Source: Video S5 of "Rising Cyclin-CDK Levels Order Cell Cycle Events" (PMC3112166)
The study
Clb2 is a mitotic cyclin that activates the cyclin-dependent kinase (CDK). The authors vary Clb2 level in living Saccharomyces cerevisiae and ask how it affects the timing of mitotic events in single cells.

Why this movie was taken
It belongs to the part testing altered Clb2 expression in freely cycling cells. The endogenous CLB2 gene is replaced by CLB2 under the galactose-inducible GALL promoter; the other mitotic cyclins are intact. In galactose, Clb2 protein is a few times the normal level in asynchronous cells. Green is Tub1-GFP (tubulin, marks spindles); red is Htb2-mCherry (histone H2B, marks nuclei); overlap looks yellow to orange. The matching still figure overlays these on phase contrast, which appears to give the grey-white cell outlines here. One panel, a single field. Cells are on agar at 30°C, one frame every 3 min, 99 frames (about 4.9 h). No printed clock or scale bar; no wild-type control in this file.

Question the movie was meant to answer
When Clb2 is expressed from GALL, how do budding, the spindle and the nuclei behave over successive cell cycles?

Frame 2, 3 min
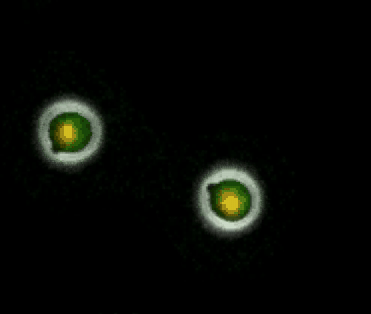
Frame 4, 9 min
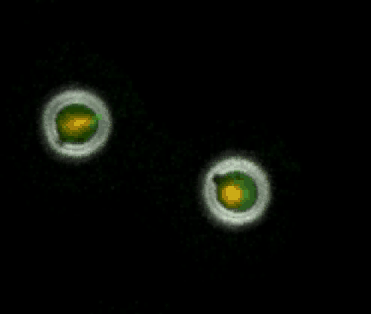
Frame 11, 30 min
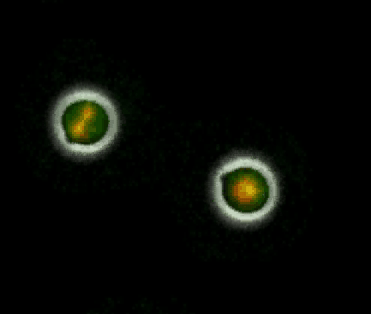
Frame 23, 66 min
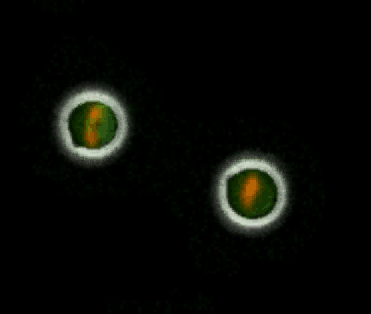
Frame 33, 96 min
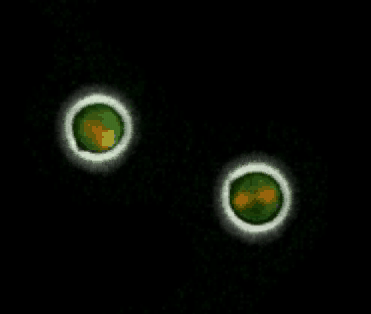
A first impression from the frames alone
Both cells run a whole mitosis in an unbudded body, and bud only after chromosome segregation and spindle loss. Seen: each cell pulls its Htb2-mCherry into two masses with no visible bud. This starts at about 15 min in the farther cell and 63-66 min in the cell nearer the centre. Both first show a bud only at about 114-117 min. Known: G1 cyclins normally trigger budding first, and the morphogenesis checkpoint (Swe1) delays mitosis in budless cells. Inference: with CLB2 transcribed from GALL, mitotic CDK may reach its threshold before the G1 cyclins do, either by repressing their transcription or by overpowering Swe1. Two of two cells do it, but there is no wild-type control.

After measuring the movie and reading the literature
Yeast nuclei divide before a working bud
In 2 of 2 starting yeast cells carrying the galactose-driven mitotic cyclin gene, the chromosomes separate inside the mother before a working bud grows and then come back together, which the source paper already reports and illustrates with this same movie.

A budding yeast cell normally builds a bud and then pulls one chromosome set into it. Here, in 2 of 2 starting cells, the nucleus divides inside the mother first. In the left cell the histone signal lengthens at 9-15 min and splits into masses 20-26 pixels apart, joined by a tubulin bar until 75 min. In the right cell it stretches at 66-72 min and is clearly double at 84-96 min, later than the finding states. The masses come back together and a bud opens at 111-117 min, when the edge measure jumps to 13-14 pixels.

Three results narrow the claim. Both cells carry a small nub from the start, well above scatter, and the bud grows elsewhere. It may be an abandoned bud or an old neck, so 'unbudded' is not shown; later daughters have similar corners. Spindle loss is clean only in the left cell. There is no cytokinesis, so this is nuclear division rather than a whole mitosis.

In the next cycle, 0 of 2 cells repeat it: the bud comes first and histone enters it about 50-60 min later. That is longer than the paper's means for either strain, about 32 and 45 min, and goes against these cells being always early.

The tests of cause could not be run: no matched wild type, Clb2 reporter, swe1 variant or septin marker is available. Three other movies show a different, arrested, budded strain. Early Clb2-CDK acting before bud growth is the best explanation, by inference from the paper, where Clb2 and anaphase come early while budding time is little changed. That weakens the G1-cyclin route; the Swe1 route is untested.

The source paper already says this. In about 6% of GALL:CLB2 cycles, cells 'with no or very small buds' complete nuclear division within the mother, nuclei often coalesce, and cells rebud. Fig. 6C shows these two cells, and the movie is captioned as the premature anaphase phenotype. They are chosen examples, so 2 of 2 is no frequency. The nearest other paper I opened, PMC8177710, sees nuclear division in budless bodies when Clb2 is the only cyclin, and blames missing Cln2.

What is left is one cell whose spindle stays long for about an hour, well beyond the paper's roughly 18 plus 10 min. The finding is real in substance, already published, and of little further interest.

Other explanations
The first two concern the nub and fit within the best explanation.
1. A bud began, stalled as a tiny nub and was abandoned, then the cell rebudded. For: nub in 2 of 2 cells from the first frames, flattening with growth, new bud elsewhere; paper says 'no or very small buds' and 'rebudded'. Against: birth necks give similar corners in this movie's daughters, judged by eye. About 50%; needs a septin marker.
2. The nub is a birth or bud neck and the cells are truly unbudded. For: those corners, and persistence for hours. Against: none decisive. About 45%.
3. Hidden bud out of focus. For: this file has no z data. Against: no histone leaves the mother and later buds are in plane. About 5%.
4. Normally timed anaphase that missed the bud (spindle position defect). For: the left cell's long spindle resembles one held in the mother. Against: no sizeable bud to enter; histone enters the bud in 2 of 2 next divisions. About 10-15%.
5. Galactose, imaging stress or strain background, independent of CLB2. For: no wild-type film here. Against: the paper attributes it to GALL:CLB2 cycles; I read no explicit wild-type frequency. About 5-10%.
Selection is certain: the caption calls them two cells exhibiting premature anaphase, so 2 of 2 is not a frequency.

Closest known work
PMC3112166 (opened): the same cells and the same claim. Left as new: only the single-cell detail of one hour-long spindle and the nub position; nothing new in kind.
PMC8177710 (opened): nearest other paper. With Clb2 as sole cyclin, spindles elongate and DNA segregates in single cell bodies without buds. Same: nuclear division uncoupled from budding under Clb2. Differs: Cln2 is off, swe1 is deleted and the cells never bud; the authors blame lack of Cln2 and think an inhibitory role of Clb2 in G1 unlikely, which also speaks against the finding's G1-cyclin-repression route.
PMC2119756 (Lew and Reed 1993): tried, not in the open collection; a lead only.
PMC7876276: abstract only; morphogenesis checkpoint delays mitosis when budding fails.

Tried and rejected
First edge script failed, replaced. Outline solidity detects the bud only at about 117-123 min, later than edge profile and eye; not used for timing. Fixed-threshold blob counts were noisy, replaced by peak separation. Green-bar length works for the left cell but is unreliable in the right cell and in low-contrast frames (27, 32). Claim of the two spindles disappearing together: dropped, as the right one could not be timed. S2-S4 rejected as controls. Searches found no closer open paper than PMC8177710. A frequency from this movie: rejected, cells were chosen as examples.

